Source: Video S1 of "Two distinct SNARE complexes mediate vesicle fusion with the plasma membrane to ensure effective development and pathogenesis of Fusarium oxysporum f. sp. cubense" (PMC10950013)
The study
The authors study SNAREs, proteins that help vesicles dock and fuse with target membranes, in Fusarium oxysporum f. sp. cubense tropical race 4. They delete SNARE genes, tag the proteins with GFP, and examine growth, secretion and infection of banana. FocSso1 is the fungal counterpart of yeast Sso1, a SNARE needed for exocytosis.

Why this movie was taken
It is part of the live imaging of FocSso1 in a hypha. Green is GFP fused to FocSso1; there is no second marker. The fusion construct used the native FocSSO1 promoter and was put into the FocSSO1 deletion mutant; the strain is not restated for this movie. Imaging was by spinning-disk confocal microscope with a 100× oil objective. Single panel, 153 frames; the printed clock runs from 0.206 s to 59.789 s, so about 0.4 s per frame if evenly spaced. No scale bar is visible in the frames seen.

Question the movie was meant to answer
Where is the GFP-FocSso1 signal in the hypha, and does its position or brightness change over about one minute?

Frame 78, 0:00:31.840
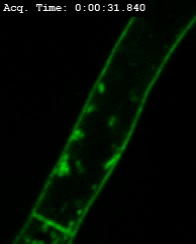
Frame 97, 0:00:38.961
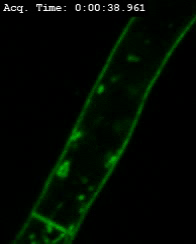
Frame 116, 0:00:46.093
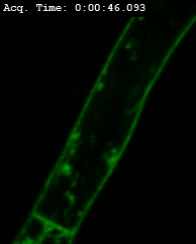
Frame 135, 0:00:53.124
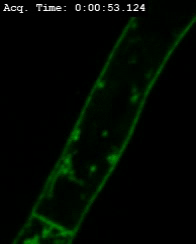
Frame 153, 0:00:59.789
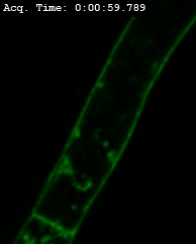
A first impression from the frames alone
FocSso1 cluster takes a concave triangular shape and sends strands around a dark rounded space, as if squeezed into the cytoplasm beside a vacuole. Seen: the lower cluster is a wedge with its base on the flank at about 32-37 s. From about 49 s it has two arms, one just inside the plasma membrane and one pointing inward. The cluster and arms form a smooth arch over a dark area, and the arch holds while the inner arm swings. The opposite flank cluster lies at nearly the same level along the hypha, and many mobile bodies cross between the two. Inference: the 'anchored patches' may be small membranes confined to cytoplasmic pockets between large vacuoles and the wall, or FocSso1 on a vacuolar membrane domain, rather than specialised plasma-membrane sites. This would explain why they stay in place yet change shape and exchange bodies. Established: fungal hyphal compartments often hold large vacuoles, and endocytosed membrane proteins can reach them. The movie has no vacuole marker.

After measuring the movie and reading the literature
Wall-side membrane cluster grows two strands
In one fungal cell compartment, one of three clumps of internal membrane carrying a secretion protein changed shape within seconds and gained two strands around a dark space, but nothing in the movie shows that a large vacuole is squeezing it.

Two limits come first. The movie has no vacuole or endosome marker, so neither the dark space nor the cluster can be identified here. And the event is one cluster of three, in one compartment of one hypha.

FocSso1 is a plasma-membrane SNARE, and the paper treats its internal signal as vesicles that reach the membrane and fade. Three larger wall-side clusters stay in place in all 153 frames. The reader saw the lower one become a wedge with two arms around a dark space, and proposed confinement by a vacuole, or residence on a vacuolar membrane.

The shape change is real. An outer strand appears at frame 124, about 49 s: above baseline in 30 of 31 later frames against 1 of 119 before, and resolved from the plasma membrane in 16 of 19. The inner strand swings through about 70 degrees. It had been a separate rod nearby, bridged to the cluster in 21 of 28 frames after 124 and 4 of 18 just before, although earlier contacts also occurred.

The vacuole arch is weak. Its circular fit depends on the starting point. The space is no darker than other interior. Two bright bodies enter its middle or right side while the arms exist. Its left part is nearly always empty, but was so before; a small vacuole or a nucleus there cannot be excluded.

A second strand appears on the opposite flank from frame 112, joined to the membrane, and is a compact body by frame 134. It fits tubules that form and collapse, but near-simultaneous strands also fit a focus or cytoplasm shift. Hyphal and septal widths are steady, which rules out only large shifts. I first thought that bodies flowed from the upper to the lower cluster; tracking did not uphold it.

The paper's pictures lend indirect support to internal membranes. In Fig. 2b, flank clusters coincide with ringed or foamy FM4-64 bodies, though in Fig. 2a most FM4-64 dots do not match GFP. Those hyphae show no obvious large vacuole. Video S2 has one loosely similar region.

Fig. 2c appears to stop before the arms (time match inferred). Shape-shifting prevacuolar clusters are known in Neurospora and tubular vacuoles in Aspergillus. What remains new is the marker and place, in one example. A vacuole-membrane marker, lumen dye and nuclear marker with fast z-stacks would decide it.

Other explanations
1. Cluster squeezed between a large vacuole and the wall (reader), about 18%. For: left part of the dark space nearly body-free all movie; large vacuoles visible by DIC in some hyphae (Fig. 7b). Against: bodies in the middle and right side during the arch (20, 34); no greater darkness or robust circular edge (34); no obvious large vacuole by DIC in GFP-FocSso1 hyphae with flank clusters (Figs 2a,b, 7d; 16, 22). A small vacuole at the left stays possible, since bodies could pass above or below it.
2. Focus or cytoplasm shift bringing existing strands into the slice, about 12%. For: a second strand appears at the other flank about 5 s earlier (39, 41). Against: hyphal and septal widths steady (39), though small z shifts at mid-plane would hardly change them.
3. Nucleus in the dark space, about 8%. For: dark holes without FM4-64 rim, plausibly nuclei, in Fig. 7c (23). No marker.
4. Plasma-membrane infolding or cortical sheet, about 7%. For: outer arm runs parallel to the membrane; the second strand touches it. Against: arm resolved from the membrane in 16/19 frames (38).

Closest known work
Nearest: PMC10124863 (opened at passages). Neurospora prevacuolar compartments are 1-3 um rings, horseshoes, pouches or curved plates of vesicles and tubules that change shape in seconds. Same: size, concave shape, speed. Differs: Rab7/V-ATPase markers near the tip, not a plasma-membrane syntaxin in a wall-side cluster beside a septum. What is left as new is only the marker and the place, from one cluster.
PMC8303533 (opened at passages): Aspergillus oryzae vacuoles marked by EGFP-AoVam3 include moving dots and tubules; late endosomes in basal cells are relatively static. Differs: a vacuolar SNARE.
PMC12069525 (opened at passages): Trichoderma Sso1 as plasma-membrane and septum marker; endocytosis in subapical cells. Differs: no Sso1 clusters or arms in the passages read.
PMC10950013 is the source paper (opened at passages).

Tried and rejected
Arch radius: tidy from one start, failed on restart and against the upper-cluster control; no radius claimed. Darkness as evidence for a vacuole: rejected. Transfer of bodies from the upper to the lower cluster, suggested by the kymograph: not upheld by tracking, claim withdrawn. Negative-peak spot control counted halos and was discarded; spots re-thresholded and tracked. Cluster segmentation in a check merged clusters, replaced in a check. Left-membrane position between clusters jumps to passing bodies and is not used. Seven searches surfaced no report of Sso1 clusters with arms; search covers titles and abstracts only.

